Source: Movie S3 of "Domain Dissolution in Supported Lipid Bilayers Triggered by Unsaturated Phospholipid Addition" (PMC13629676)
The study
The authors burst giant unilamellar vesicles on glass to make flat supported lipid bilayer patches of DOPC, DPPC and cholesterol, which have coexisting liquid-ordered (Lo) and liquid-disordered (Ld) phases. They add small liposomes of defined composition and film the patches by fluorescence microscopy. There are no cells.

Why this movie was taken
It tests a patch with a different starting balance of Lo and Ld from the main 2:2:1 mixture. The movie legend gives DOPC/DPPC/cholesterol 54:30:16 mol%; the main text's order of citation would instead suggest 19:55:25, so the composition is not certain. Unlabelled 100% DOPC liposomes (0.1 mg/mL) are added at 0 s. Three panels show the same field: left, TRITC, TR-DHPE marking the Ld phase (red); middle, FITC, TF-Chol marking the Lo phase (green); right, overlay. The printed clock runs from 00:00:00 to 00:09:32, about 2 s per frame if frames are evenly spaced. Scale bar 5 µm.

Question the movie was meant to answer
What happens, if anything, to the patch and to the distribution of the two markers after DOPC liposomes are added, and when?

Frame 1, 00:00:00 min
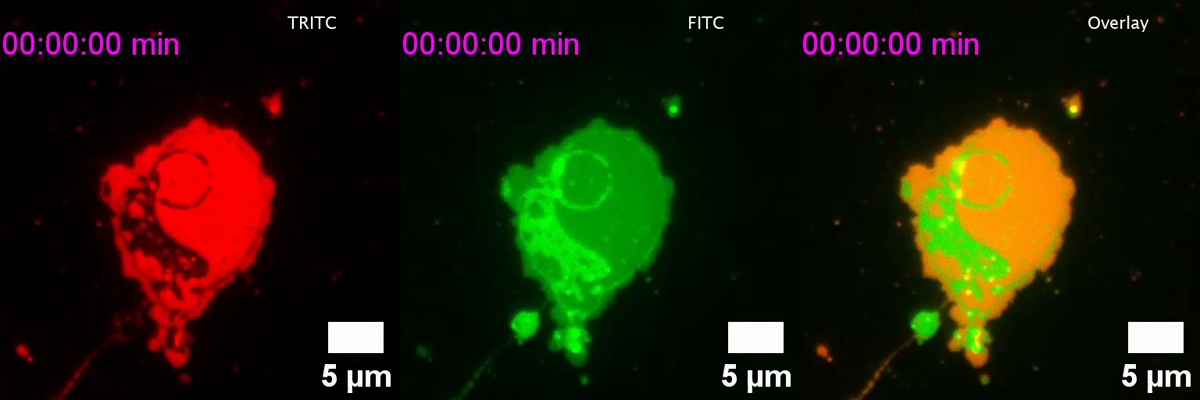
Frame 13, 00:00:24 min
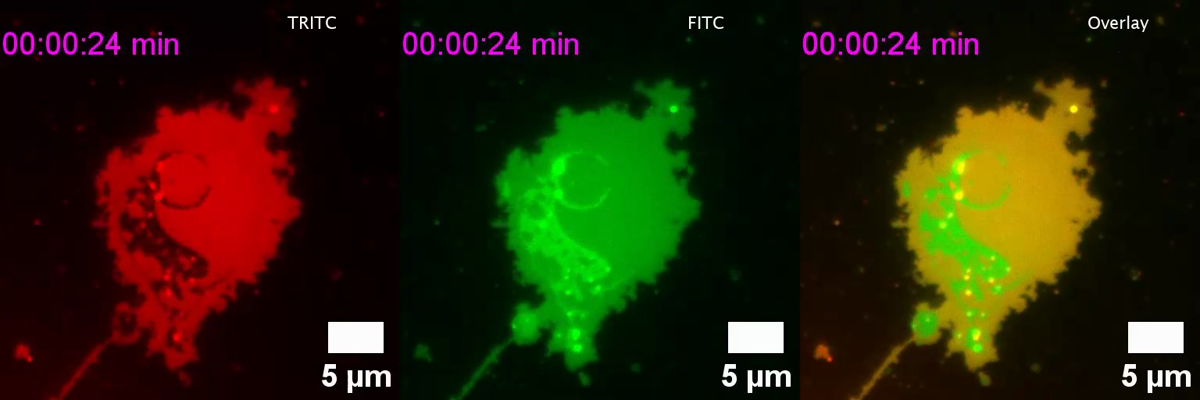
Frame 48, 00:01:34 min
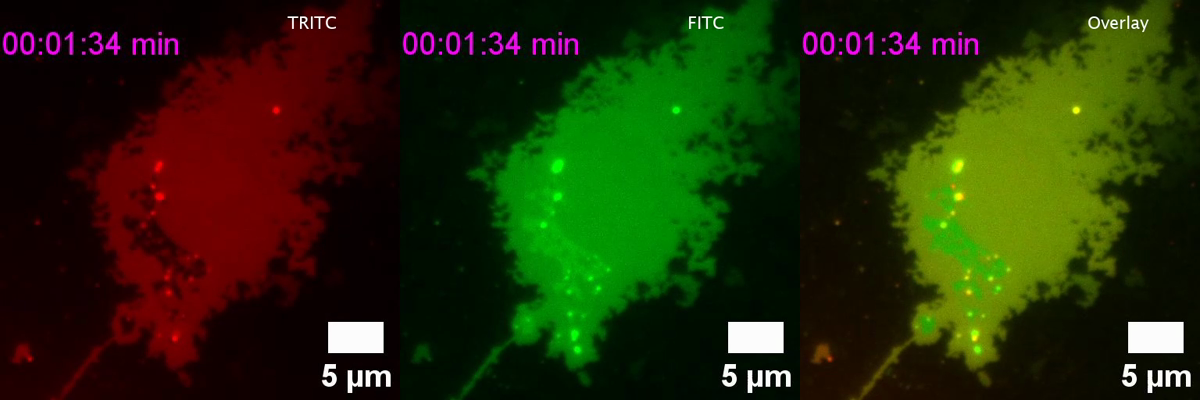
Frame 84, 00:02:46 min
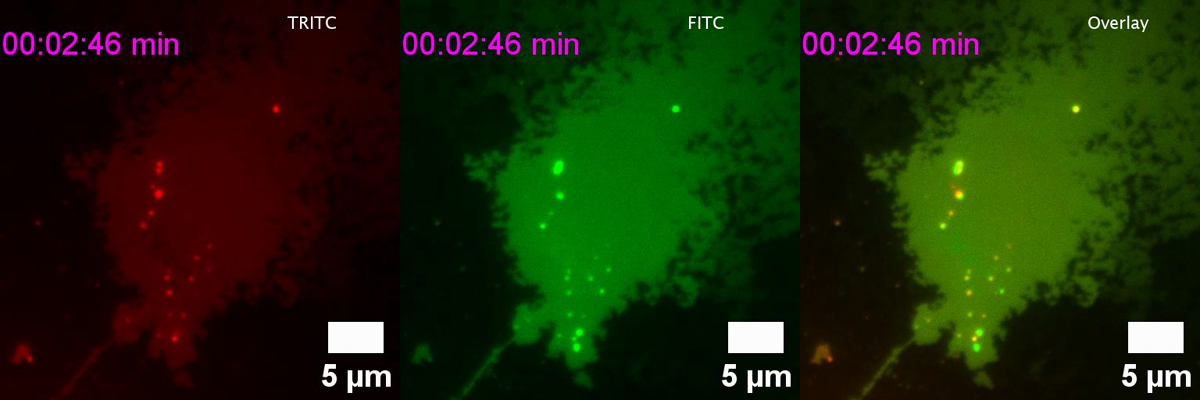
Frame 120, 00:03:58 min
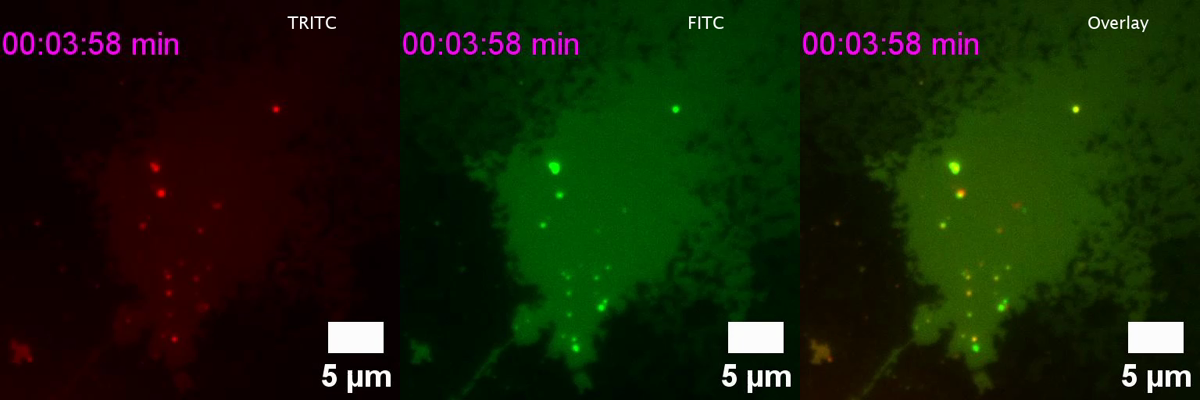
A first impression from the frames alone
Spreading leads and Lo loss follows: the main Lo domain largely survives the first minute of growth, then dissolves to one visible fluid phase. Seen: the margin advances from about 8 s and the sheet grows greatly by about 1 min, while the main Lo domain keeps most of its outline until about 1:04-1:20. It is then halved by 1:34 and reduced to a trace by 2:46-2:58. Known: adding DOPC should move a DOPC/DPPC/cholesterol mixture toward and eventually out of coexistence. Inference: the lag could mean that Lo shrinks only after enough DOPC has diffused in, or that DPPC and cholesterol leave Lo slowly. These options predict different dependence on dose and distance. The lag makes the patch a possible readout of how fast a membrane is driven along a phase-diagram path.

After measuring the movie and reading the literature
Membrane patch grows before its ordered domain dissolves
In this movie, DOPC liposomes enlarge a two-phase membrane patch within seconds, while its main ordered domain shrinks more slowly and is gone by about 2 min 45 s; the paper already describes this sequence.

Limits first. This is one patch with one main Lo domain; lipid composition was never measured, and the tests that would identify the rate-limiting step (stopping the liposomes, corrected composition) cannot be run on these films.

What is seen: the patch grew 38% by 24 s and at least 72% by 64 s. In the hand-placed segmentation the main Lo domain kept 95% of its early area at 24 s and 74% at 64 s, was about half at 96 s and was gone by 168 s. A second segmentation gave less early survival, 85% at 20 s and 69% at 60 s. So the order is right, but there is no one-minute pause: shrinkage is visible by 20-40 s and then nearly linear. Thin arcs and islands go first and thick parts last, so part of the apparent lag is geometry.

Among three other DOPC movies, growth clearly leads in two: S2, and S6 where Lo persists for minutes under bound cholera toxin. In S1 it does not clearly lead: Lo was 0.88 when growth was 10%, and 0.58 at 60 s. The one matched-liposome movie keeps Lo through more than fivefold growth.

Of the reader's two causes, slow arrival of DOPC is unlikely as the main delay, because dye beside the domain is diluted within 24 s and evenly. Slow exit of DPPC and cholesterol remains possible. Lo area follows dilution and time about equally well, and dye dilution also rises in the matched control, so this movie cannot say whether Lo vanishes at a fixed dilution or after a fixed time.

One weak lead remains. By area alone the patch should be near 73% DOPC at 64 s, beyond the 60-69% at which a crude lever rule would remove Lo, yet two-thirds or more of the main domain is there. A true boundary at 75% or more would remove the puzzle.

The source paper already reports the finding. It says that at 60 s the S1 patch enlarges while Lo is 'relatively unchanged' and later shrinks, and it reports dose-dependent rate and lag and the matched control. Figure S5 shows this movie and labels it 54:30:16. Main figures could not be viewed. Its readout, TF-Chol intensity, falls early with little area change and in the control too, so it mixes dilution with dissolution.

Verdict: real, already reported, with one small unplotted lead.

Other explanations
1. Slow exit of DPPC and cholesterol from Lo, about 40% as a real contributor. For: Lo persists beside diluted Ld; border recession is only about 0.005-0.01 µm/s (inference); Lo persists very long in S6, though CTxB cross-linking may do that. Against: dose dependence in the paper fits supply control; S1 Lo falls almost with growth. Missing test: stop the liposomes and see whether Lo keeps shrinking; cannot be done here.
2. Equilibrium lever-rule retreat in step with supply, about 40%. For: near-linear fall against dilution, little lag in S1. Against: crude mass balance predicts earlier loss, on assumed tie-line ends.
3. Diffusion of DOPC across the patch as the main delay, about 10%. For: far edge dimmer. Against: even interior dilution within seconds.
4. Liposome accumulation before rupture, about 5% for the delay after growth. For: the authors invoke it for the dose-dependent lag. Against: growth here begins by 4-8 s.
5. Display, bleaching or probe loss without Lo loss, about 5%. For: green Lo/Ld contrast falls 1.50 to 1.29 by 24 s with little area change, and 4.7 to 2.4 by 200 s in the control that keeps Lo; reduced TopFluor-to-Texas Red quenching is possible but untested. Against: the red outline itself retreats and vanishes.

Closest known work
PMC13629676 (source, opened): same system, same sequence and dose dependence; differs only in using stills and TF-Chol intensity instead of Lo area against growth. PMC10257014 (opened in passages) is the nearest other paper opened: DOPC GUVs fused with DPPC:cholesterol GUVs, lipids redistribute towards tie-line compositions; it studies domain formation and hemifusion, not dissolution kinetics on a support. The Enoki and Feigenson exchange work cited by the source was searched for and not found. Other searches gave nothing closer by title and abstract. Left as new: only the area-against-growth numbers.

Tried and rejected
An adaptive mid-level threshold followed noise after about 160 s. Immobile red puncta as a bleaching control failed because they move, merge and change brightness. Green contrast fails as a Lo measure because it falls in the matched control. TR-DHPE dilution fails as a specific DOPC measure for the same reason. The first S6 segmentation followed the growing red sheet and was replaced by one restricted to the Lo domain. S5 red area rejected because Ld is clipped. S1 and S2 are also clipped at the start (0.74 and 0.69 of reference pixels), so their early dilution values are not used.

